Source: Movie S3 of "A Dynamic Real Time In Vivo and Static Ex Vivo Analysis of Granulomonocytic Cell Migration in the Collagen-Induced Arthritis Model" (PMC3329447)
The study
The authors image neutrophils and monocytes (together called granulomonocytic cells, GMC) in the joints of living, anaesthetised mice with collagen-induced arthritis, a model of rheumatoid arthritis, and combine this with staining of tissue sections.

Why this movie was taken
It is part of the description of GMC behaviour in inflamed synovial tissue. The mouse is a lysM-EGFP C57BL/6 animal with arthritis; skin over a metatarsophalangeal joint was opened, leaving the joint capsule closed. Green is EGFP, expressed by GMC (neutrophils usually brighter than monocytes). Magenta is second harmonic generation from collagen, drawn by Imaris software as a computed surface rather than raw signal. Single panel, 3D view of two-photon z-stacks taken about every 5 min for about 2 h; elapsed time is printed at lower left. Scale bar 80 µm.

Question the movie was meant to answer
How are GMC distributed in the tissue of an arthritic joint, and does their number, position or arrangement change over about two hours?

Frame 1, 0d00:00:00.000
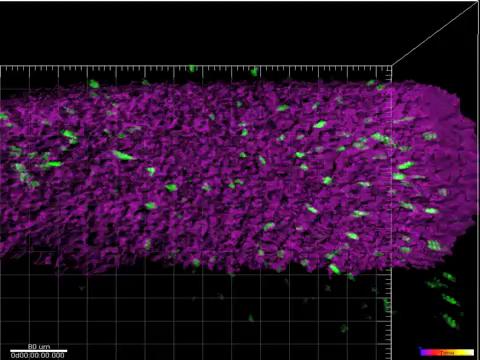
The tissue is the collagen-rich covering of an arthritic toe joint, and the EGFP-bearing cells are neutrophils and monocytes that have already entered it. In inflamed synovium generally, chemokines and adhesion molecules on activated venules bring these cells out of the blood. They then crawl amoeboid-fashion between collagen fibres, releasing proteases, oxidants and cytokines that sustain inflammation and damage the joint. With the capsule left closed, the recording asks whether this population keeps moving, gathers, grows or drains away over two hours, or holds steady.

At time zero the infiltrate is established but dispersed: several dozen GMC sit mostly singly along the collagen, with looser groups toward both ends and no dense swarm. A few lie beyond the collagen surface, perhaps in softer tissue that gives little second harmonic signal. Some cells are compact and others drawn out, which could reflect crawling, although the striped, slanted cells at the near end are probably stretched by coarse z-sampling or tissue motion. Bright cells are more likely neutrophils and dim ones monocytes, but cells partly buried under the computed collagen surface also look pale, so brightness alone cannot identify them. One time point cannot show which cells are migrating, and vessels are unlabelled, so some could still be intravascular.

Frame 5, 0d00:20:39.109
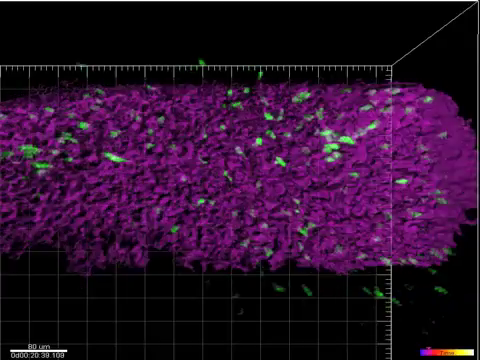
Most of the GMC are migrating, and the population is already shifting across the tissue. Within 20 minutes almost every cell position has been replaced, while about 65 separate cells remain visible against about 75 at the start. The lower half of the collagen loses many of them, from roughly 25 to about 10, and the upper half gains a few; crawling could do this, or a slow change in imaged depth. One elongated cell toward the far end creeps only about 10 µm, and two cells beyond the upper margin barely shift, so tissue drift is small so far and the turnover elsewhere is mostly real crawling. In infected mouse footpad and toes, lysM-EGFP neutrophils crawl at about 8 µm per minute (PMC2645696), so within a five-minute gap they can exchange places and individual tracks are uncertain. The slow cell may be tightly adherent or a resident macrophage; lysM also marks macrophages.

Toward the near end (its orientation along the toe is not marked), several bright cells have come together over the last five to ten minutes. They may be following a local chemoattractant such as LTB4, or collecting around a vessel, but chance crossing is possible. Only persistence or growth of the group would suggest swarming.

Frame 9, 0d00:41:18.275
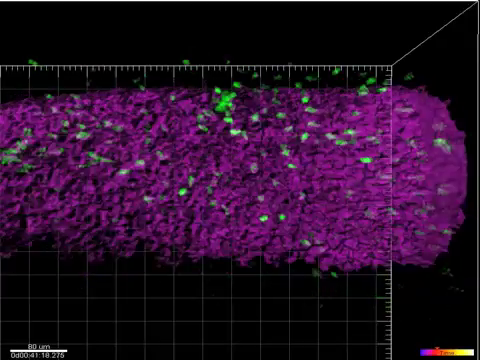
GMC are gathering at a new site while the near-end group has broken up. That group loosens over the next ten minutes and its cells are now spread out, so it was a transient crossing or a brief response, not a lasting swarm. Near the upper margin, mid-length, only one bright cell with a dim neighbour stood out at about 31 minutes; a small knot followed at 36, and now a packed cluster roughly 30 by 45 µm, with more cells strung out beside it. This rapid build-up suggests local recruitment. In other tissues, the first neutrophils at a small lesion release LTB4, which draws in more distant ones (PMC9038224), but cells leaving an unlabelled venule could also look like this.

The tissue itself now moves: the elongated cell, an upper-margin cell and the near end all shift about 15-20 µm toward the far end, and the elongated cell dims. GMC beyond the upper margin rise from about 8 to 21 while those beyond the lower margin fall from about 8 to 2, and the lower half of the collagen stays sparse. Part of this may be the same tissue movement. Overall, with about 70 cells countable, the change looks more like redistribution than a clear rise in number.

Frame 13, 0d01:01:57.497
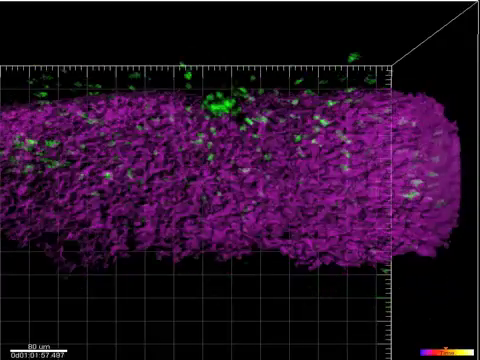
The GMC cluster has persisted, so this gathering now looks more like a swarm than the near-end group did. At 46 minutes it appeared to shrink to a small bright core with dim neighbours, but about a third of the countable GMC across the whole field disappeared in that same frame, so a brief depth shift may have hidden part of it. By 51 minutes many cells were strung along the upper margin beside it, and a dense core is now back, roughly 50 by 35 µm with individual cells around it. It shifts only about as far as the tissue, suggesting a fixed focus. Neutrophils there may be relaying LTB4 to recruit others, as in other tissues, though leakage from an unlabelled venule remains possible.

The collagen surface is missing just beside the cluster. Swarming neutrophils might displace or digest matrix, but the computed surface could also simply drop out here, and it is thinning along the lower margin at the far end too.

Meanwhile, the lower half of the tissue, already sparse at 41 minutes, now shows only a few GMC, and the number beyond the upper margin is almost unchanged. Countable cells have fallen to about 55. Single cells also look dimmer than before while the core keeps its brightness, so joining the cluster, bleaching and a depth shift could each contribute, and net exit is unproven.

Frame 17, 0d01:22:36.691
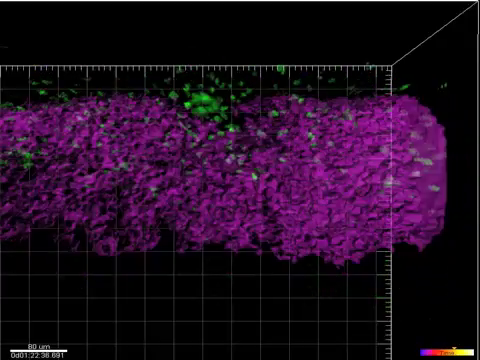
The GMC cluster has become a lasting, anchored focus, now more than 40 minutes old and still growing modestly, from about 40 to 45 µm across. From about 72 minutes its cells form a rim around a dim, slit-like centre, with a short file of cells touching it at that time. GMC could be packing around a vessel, a dying cell or damaged matrix, although dead cells that had lost EGFP or poorly sampled depth could also leave a dim middle. Separate cells within about 80 µm of the core increase from about 17 to 26, with a dip at 77 minutes. The core and the near end of the tissue have both shifted about 20 µm toward the far end, so the core is riding with the tissue. This strengthens the case for a fixed attractant source, probably reinforced by neutrophil signals such as LTB4. Cells could equally be leaving a venule there, or starting to disperse from the core, since individual paths cannot be followed across these gaps.

The gap in the collagen surface beside the focus has widened. Matrix displacement or digestion is possible, but the surface also recedes along the lower margin, where there are few GMC, so signal loss or a depth shift may explain it.

Elsewhere, GMC keep changing position and almost none remain in the lower half. Countable single cells fall from about 55 to 43 as they dim, so the change is local gathering without an overall rise in number.

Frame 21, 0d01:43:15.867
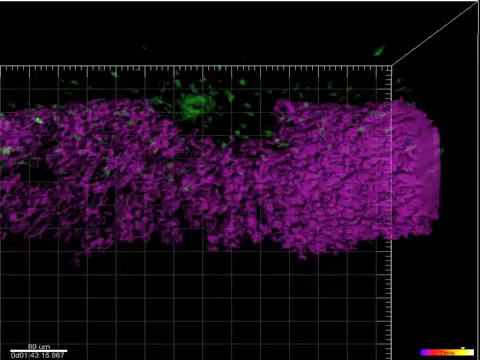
The GMC focus is holding but no longer growing: recruitment appears to have levelled off and may be waning. The dense core, now over an hour old, is widest and brightest at about 88 minutes, nearly 50 µm, then settles to 40-45 µm as it dims to about half its peak. It still moves roughly with the tissue. Its rim-and-dim-centre arrangement recurs throughout the interval, so the cells may be held around something at the middle. Cells in the rim have blurred together while cells outside stay distinct, which could mean tight packing, dying cells or scattered light. Single cells nearby fluctuate, rising again to about 20 at 98 minutes, and end fewer than at 83 minutes. In other tissues, neutrophil swarms stop as crowded cells desensitise to the LTB4 and CXCL2 they release (PMC9038224); that could apply here. Fading EGFP might also mean dying cells, but GMC become fainter and fewer across much of the tissue, including the near end, so bleaching or a depth shift probably contributes.

The collagen gap beside the focus widens to about 130 µm, with scattered GMC inside it. Local proteolysis remains possible, but another gap opens toward the far end where no swarm is visible, which favours loss of second harmonic signal or tissue movement. Apparent cell loss therefore does not establish that GMC have left the joint.

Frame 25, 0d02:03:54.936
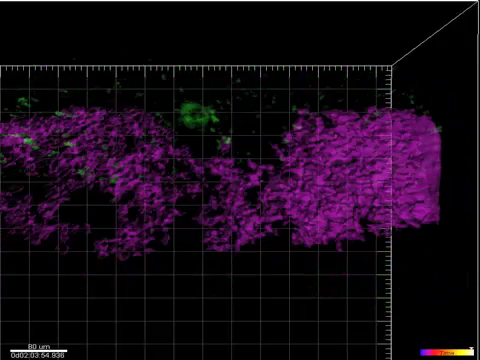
The GMC focus has outlasted its recruitment phase: the core persists, about 80 minutes after it became obvious, while the halo of single cells thins from about 17 to 10. The core loosens to roughly 60 µm across near 1 h 53 min, then tightens to about 50 by 35 µm, and its roughly 10 µm shift matches the collagen margin. Its cells therefore seem held at an anchored site, probably by adhesion and residual attractant. The dim centre seen since about 72 minutes becomes less distinct while the core is loose, then shows clearly again inside a ring of GMC. An arrangement that returns for some 50 minutes suggests cells packed around damaged tissue, a vessel or dead cells, though poor sampling of the core's depth could also leave a dark middle.

Elsewhere, a few GMC toward the far end still change position and a small group appears at the gap's edge, so some motility remains. Collagen gaps open in the lower half, where almost no GMC are seen, and one large patch there reappears within five minutes, further favouring signal loss over digestion by the swarm. Because no GMC show through these openings, the scarcity of cells there is not simply concealment by the collagen surface. Across two hours, a scattered population has given way to one durable focus; fading signal prevents judging whether total numbers fell.

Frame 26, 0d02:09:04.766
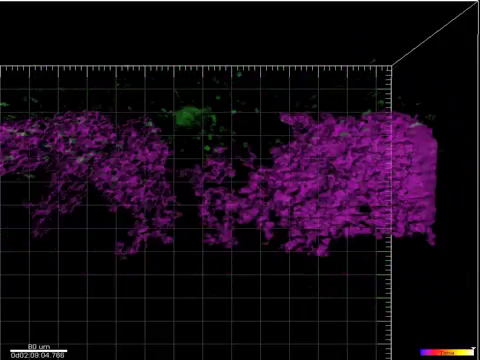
The GMC focus remains anchored while the cells around it stay sparse, so it ends the recording as a retained aggregate rather than a growing swarm. Its core is dimmer and flatter, roughly 45 by 30 µm with a few cells beside it, and lies about 10 µm from its previous position. The dim centre has filled in. After recurring for about 50 minutes it could have closed as cells packed inward, but with the core at its faintest and slightly displaced, a different depth through the aggregate would look the same.

The small group at the gap's edge has separated into scattered single cells, suggesting that some GMC still crawl and that this contact was transient. GMC toward the far end are also fainter, but fading or a depth shift could explain this without cells leaving.

Collagen signal returns in patches between the focus and the near end while other patches there and in the far lower half disappear. Fibres could not be rebuilt that fast, so tissue movement or surface thresholding, rather than proteolysis, probably drives these changes.

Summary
Neutrophils and monocytes (GMC) enter inflamed synovium from the blood and crawl through its collagen, guided by chemoattractants and adhesion. At time zero, several dozen lay mostly singly along the collagen. By 21 minutes almost all positions had been replaced, so many cells were probably crawling, although individual paths cannot be followed across five-minute gaps, and the lower half had already lost most of its GMC. A loose group near one end formed and dispersed within about 20 minutes. A second gathering began at about 36 minutes near the upper margin and was a packed cluster by 41 minutes. An apparent shrinkage at 46 minutes coincided with a drop in visible GMC across the whole field. The core then grew from about 40 µm at 62 minutes to nearly 50 µm at 88, gained most neighbours at about 72-83 minutes, and from 72 to 124 minutes repeatedly showed GMC around a dim centre. Afterwards its neighbours thinned, mainly after 100 minutes, while the core persisted, dimmer, and moved roughly with the tissue. This resembles neutrophil swarming, in which LTB4 relays recruit cells in other tissues (PMC9038224), but no signal was measured. Single cells dimmed from about 46 minutes and the collagen surface shrank steadily from about 30 minutes, so apparent losses are ambiguous.

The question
The movie answers this partly. Distribution and rearrangement are clear: GMC are scattered at 0 minutes, packed into one focus by 41 minutes, surrounded by many single cells at 83 minutes, and still clustered, though dimmer and with fewer neighbours, at 103 and 129 minutes. Number is not answered. Separately visible cells held at roughly 60-75 until 41 minutes, then fell to about 43 at 83 minutes and 11 at the end. Some joined the focus or merged into it visually, and the decline coincides with dimming EGFP, shrinking collagen surface and tissue shift, so others may have left, died, bleached or moved out of depth. In a companion movie of arthritic tissue, hundreds of GMC stay in view for an hour without a comparable fall, whereas a healthy joint shows only a few. A companion close-up from arthritic mice shows GMC merging into a cluster about 50 µm across within 30 minutes, so this focus is not unique, but how common such foci are remains unknown.

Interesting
First, the lasting focus could be a swarm around a dying cell or local damage, including damage from surgery or the laser, or GMC leaving a venule. Its recurring dim centre fits cells packed around something, or dead cells in the middle, but coarse depth sampling could mimic it. I am confident that the focus formed and persisted, but unsure why. Vessel and dead-cell dyes, LTB4-receptor blockade, finer depth sampling, and lower laser power or repeated fields would separate these.

Second, the core persisted while its halo thinned, whereas the first group broke up early. Recruitment and retention may be controlled separately, for example by attractant desensitisation versus adhesion. My confidence is low to moderate, because fading could hide halo cells. Faster imaging with photoconverted GMC and integrin blockade would test this.

Third, the collagen surface opened beside the focus from about 51-62 minutes and was lost most completely there. Neutrophil proteases or matrix displacement could contribute, but I doubt they are the main cause: gaps also opened where few GMC were seen, large patches reappeared within five minutes, and the healthy joint's surface has gaps with hardly any GMC. Raw second harmonic stacks with fixed thresholds, a protease-activated probe and protease inhibitors would decide.

